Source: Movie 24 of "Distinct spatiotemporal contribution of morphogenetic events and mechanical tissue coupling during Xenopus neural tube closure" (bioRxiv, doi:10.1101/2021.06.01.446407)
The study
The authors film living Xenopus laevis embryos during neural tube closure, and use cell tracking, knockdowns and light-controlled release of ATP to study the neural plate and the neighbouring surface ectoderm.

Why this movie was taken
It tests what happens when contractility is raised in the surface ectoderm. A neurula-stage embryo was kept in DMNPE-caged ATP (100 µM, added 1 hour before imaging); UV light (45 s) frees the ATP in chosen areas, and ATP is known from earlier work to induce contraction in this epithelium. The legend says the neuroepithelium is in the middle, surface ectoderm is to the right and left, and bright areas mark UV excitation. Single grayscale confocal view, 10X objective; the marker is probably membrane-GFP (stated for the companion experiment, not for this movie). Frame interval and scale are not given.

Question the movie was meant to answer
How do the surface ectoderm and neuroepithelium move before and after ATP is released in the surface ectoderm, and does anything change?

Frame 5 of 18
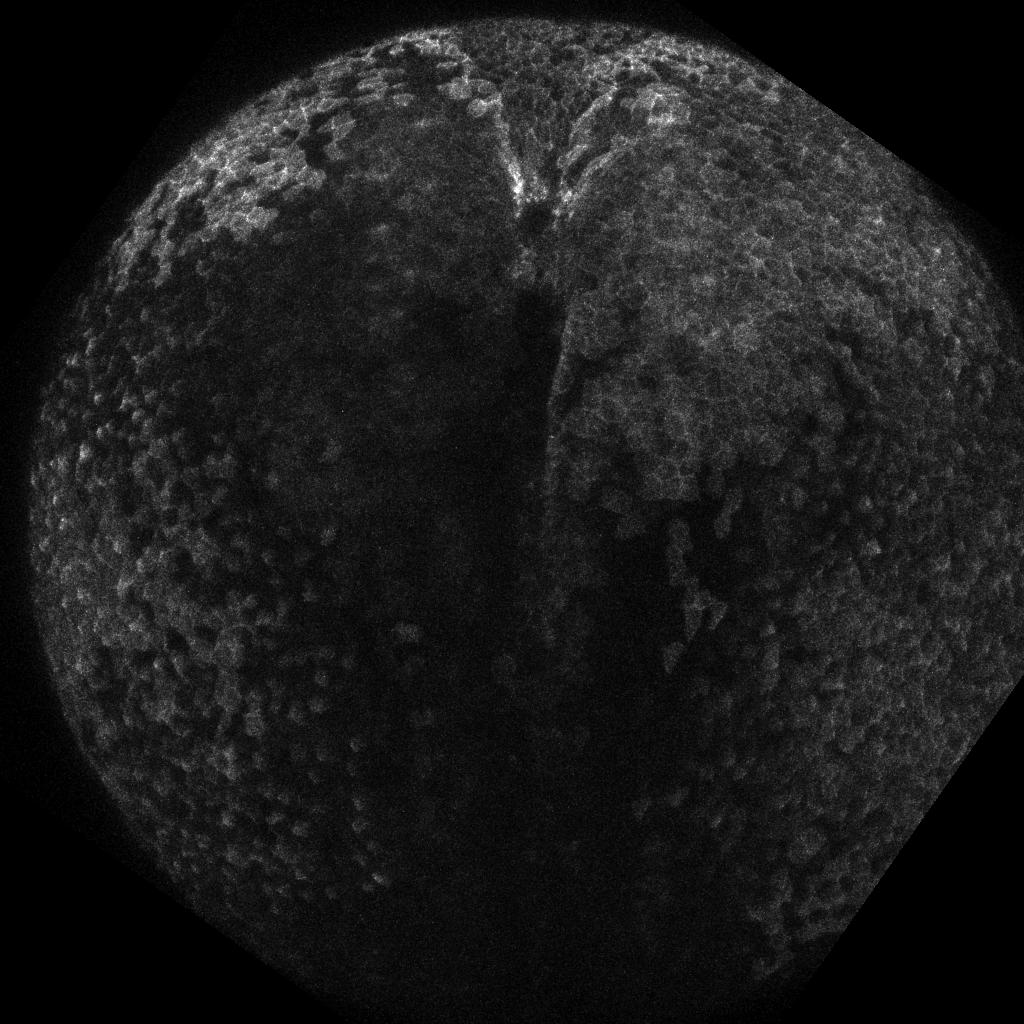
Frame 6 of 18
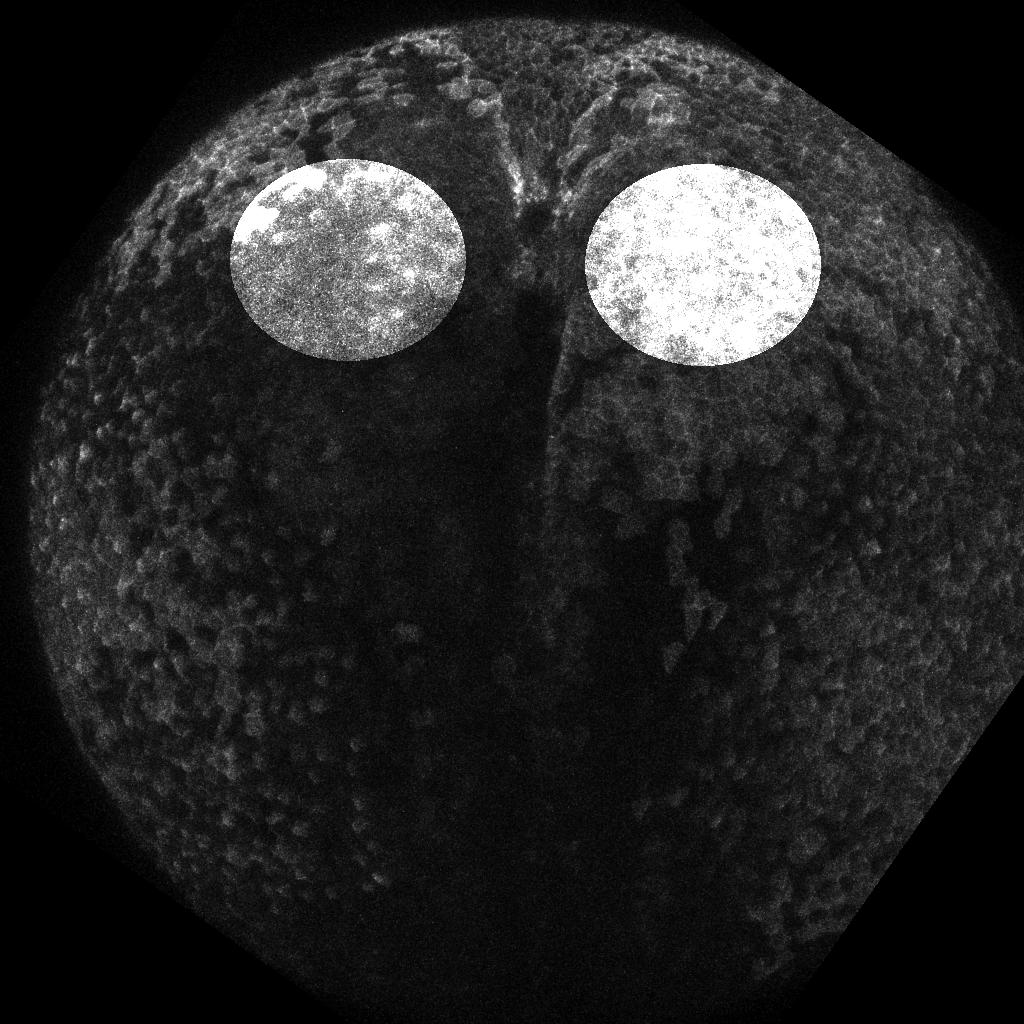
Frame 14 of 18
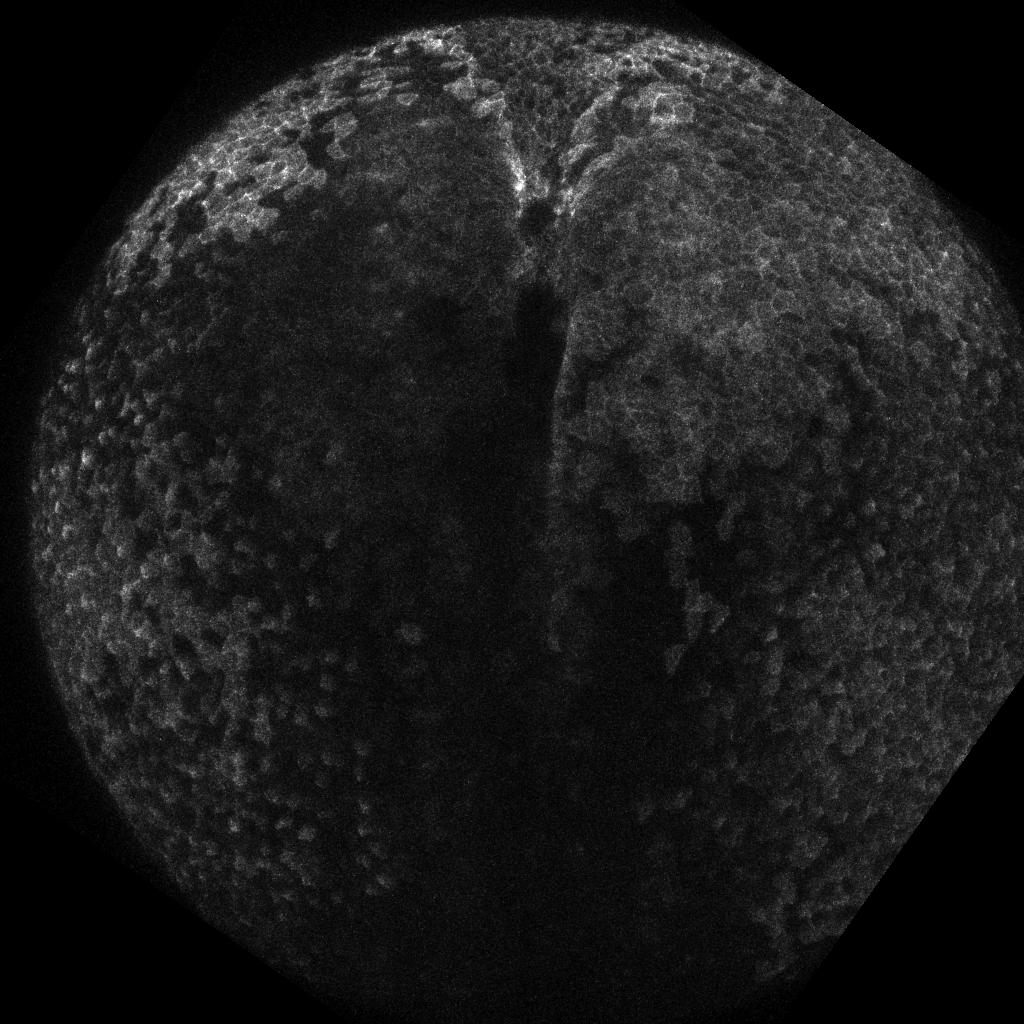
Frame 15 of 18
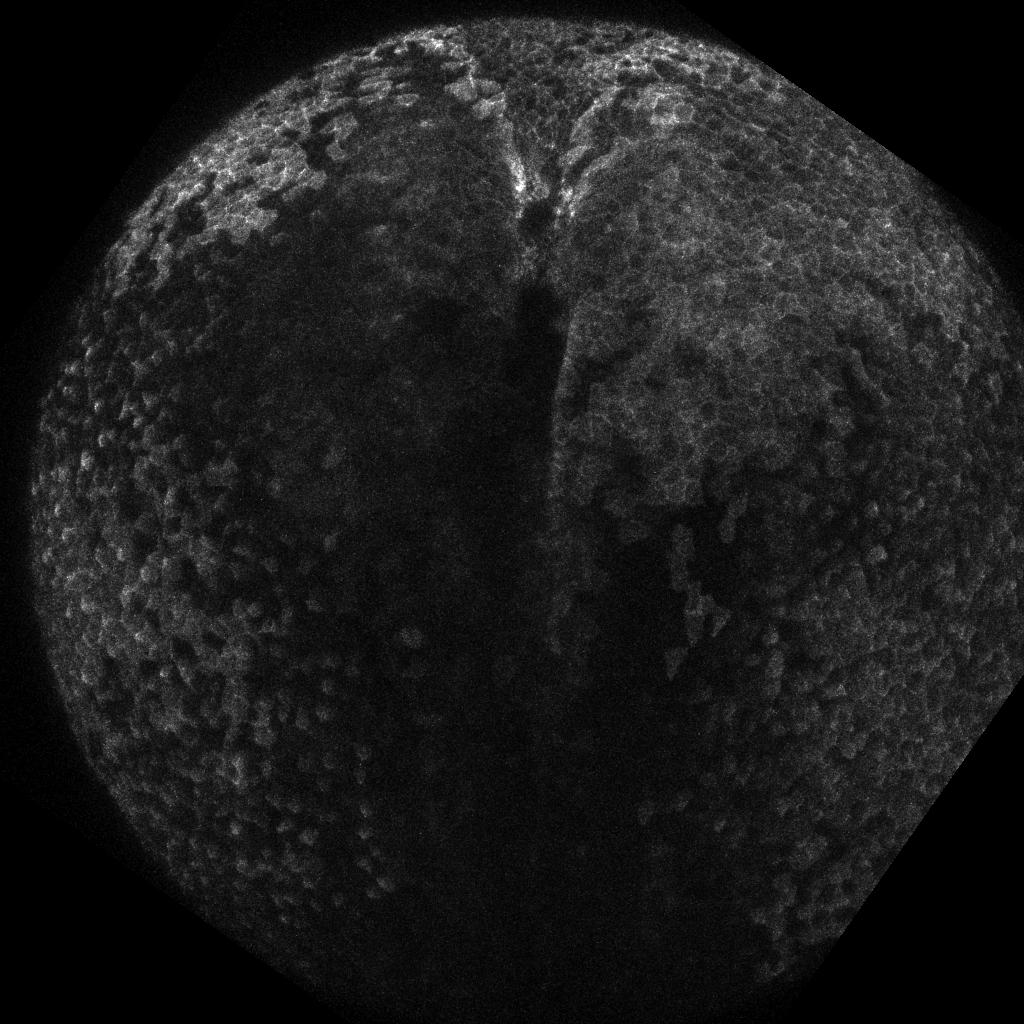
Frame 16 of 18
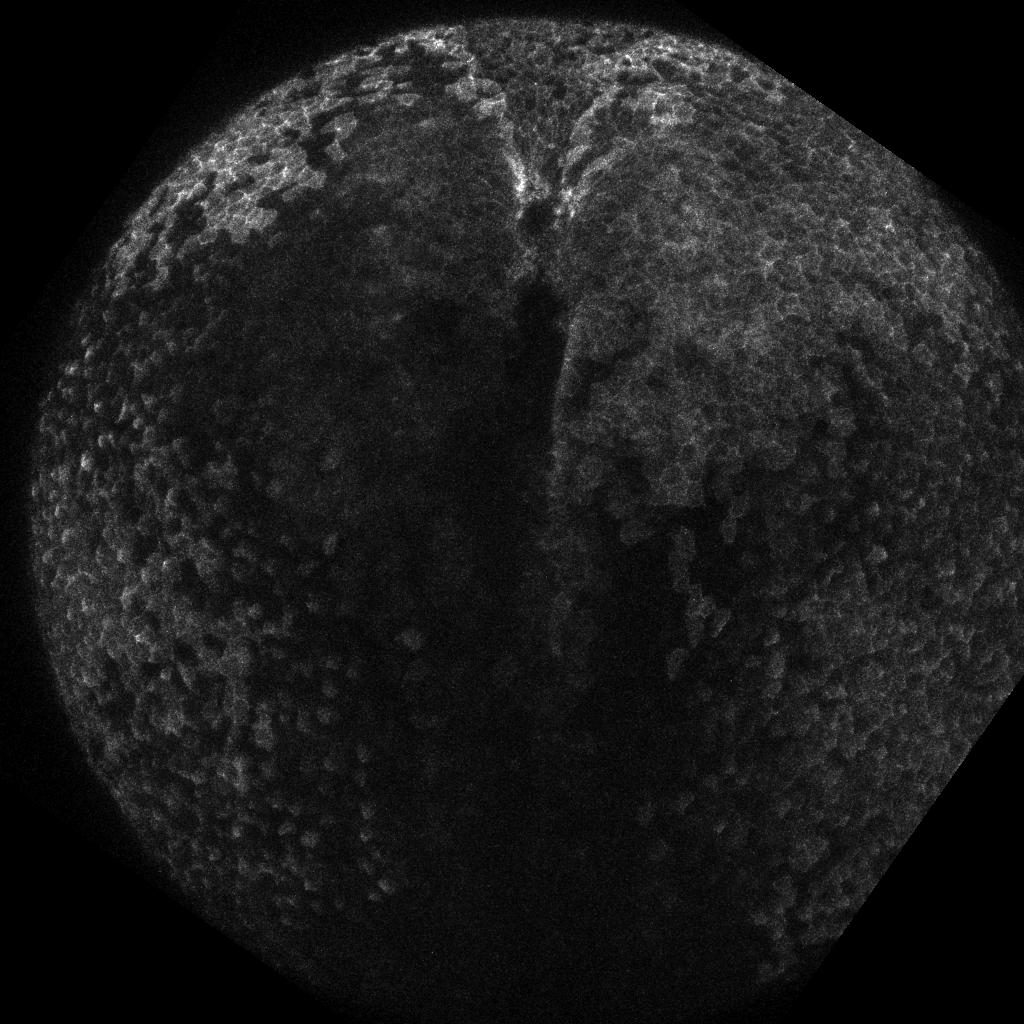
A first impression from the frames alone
Exposed ectoderm reverses while the upper neural folds keep closing. Tracked in the notes: both flanks converge by about 3% before release, then part by about 1.5%, 1.6% and 0.5% in the first three new views, and finish about as far apart as in frame 1. The upper folds keep approaching at a similar pace. Inference: the folds farther headward can close without medial advance of ectoderm beside the lower folds. The lower folds barely change spacing, so coupling may be local along the axis. The upper folds lie mostly outside the exposed level, so their closure does not prove that the plate is independent of ectodermal tension.

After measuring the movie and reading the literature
Head folds keep closing as skin reverses
In one frog embryo, after ATP was released by light in the skin beside the forming neural tube, that skin slid away from the midline, yet none of seven measured fold levels reopened and the three farthest headward did not slow.

In a closing frog neural tube, skin normally travels toward the midline as the plate narrows. The authors released ATP in skin on both sides and report that skin movement reversed, closure slowed and hinge points were blocked. The first reader noticed that folds farther headward kept closing.

The decisive controls are missing: no UV-only embryo, no timestamps and no second embryo in the files. This is one embryo and ten independent views, five on each side of a gap of unknown length.

Within that limit the observation holds. In 2 of 2 patch-level bands, skin beside the midline converged by 6.6-7.8 px, then parted by 3.5-5.4 px in the first new view and 1.9-3.5 px in the next. In the upper band the parting faded, and by frame 18 its interval includes zero. None of seven rim levels reopened over frames 14-18. Three (rows 101-145) did not slow; two near the meeting point (rows 205 and 218, sharing one landmark) clearly slowed, from 0.85 and 0.65 to 0.36 and 0.22 px per frame; the two between are borderline or unclear. Rigid rotation explains much of the overall motion but not the parting, and the outline hardly moves.

The inference of local axial coupling is untested. Nearly shut folds may slow anyway, and no control gives two-sided fold spacing. Skin farther out also parted briefly at head level, and within patch rows the rims approached while skin farther out retreated. Thus rim closure separates from skin movement across the rim, not only along the axis. In an unperturbed embryo the right-side skin kept moving medially at rows 110-420, but head-level blocks lost medial motion without ATP; drift was not removed (Movie 9).

The presumed cause is also unseen. Exposed patches enlarge slightly in the first new views, as does unexposed skin. The same measure detects shrinkage in Movie 22, although tissue outside its exposed box shrank as well. Contraction may have ended during the gap, since lysate-driven contractions last about two minutes; UV, handling or non-rigid shape change remain possible.

The skin reversal is the paper's own result, plotted in Fig. 6H. Continued headward closure is not mentioned in the text read and qualifies 'blocked'; published Fig. S11 could not be seen. Mouse work already shows that raised skin stress can permit fold apposition yet stop progression. What remains new is a modest, single-embryo qualification: slowing was regional. Shifting the patches along the axis, with UV-only controls, would settle it.

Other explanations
1. Ordinary slowing near the meeting point: shown neither way, because no control gives two-sided fold spacing. Could explain the axial gradient of slowing, not the skin reversal. About 20% as the main cause of the gradient.
2. UV, heating, handling jolt or non-rigid change in embryo shape at exposure, then settling. For: motion is greatest in the first new views and fades; exposed patches enlarge (area +0.36±0.22% and +1.61±0.19% over 5-14; +0.56±0.16% and +0.84±0.13% over 14-15), like unexposed skin below (+1.48, +2.16% over 5-14) and head discs (+1.42, +1.86%). The same measure sees shrinkage in Movie 22 (box -5.4% at first view after UV, -2.1% over 18-20, -3.2% over 20-25), but unexposed tissue on that side shrank too (-4.3, -1.6, -2.5%), distant skin changed -1.8% at the first view, and the box already shrank 0.7-0.9% per five frames before UV; so it validates the measure, not restriction to exposed cells. Not excluded; about 20%.
3. Rigid roll, drift or uniform magnification: rejected for the parting. Under 5%.
4. Contraction over before frame 14: published lysate-induced contractions last about 2 min. Compatible with rival-free explanation above; untestable with the gap unrecorded.

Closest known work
Nearest: PMC9340557 (opened), the published version. Same experiment and skin reversal, with vector angles for three embryos; it reports closure slowed or hinge points blocked. What is left: fold approach by axial level in one embryo, with 3 of 7 levels not slowing. PMC6554357 (opened): mouse Grhl2 over-expression raises surface ectoderm stress, compatible with fold apposition but not with progression of closure; similar idea, but chronic, genetic and spinal. PMC12516192 (opened): lysate and ATP contract Xenopus epithelia, lysate response about 2 min; no fold measurement. Search openings only: PMC10618430 (skin tension varies in space during mouse closure), PMC13680966 (raised ectoderm tension, chick defects), PMC8126771 (mouse hindbrain closes faster rostrally).

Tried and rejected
Brute-force matching returned no output; replaced in a check. Rigid rotation did not remove the parting. Dark-slit edges were too noisy to tell whether the lower groove reopened: band 225-245 widened from 24.5 to 26.5-27.6 px, 350-370 jumped between edges, and 310-330 narrowed. Movie 9's left side was too dim for a two-sided fold control. 'Upper folds mostly outside the exposed level' is partly wrong: rims at rows 165-218 are within the patch rows. My earlier statement that headward skin did not reverse holds only near the rim; it is corrected here from a check.

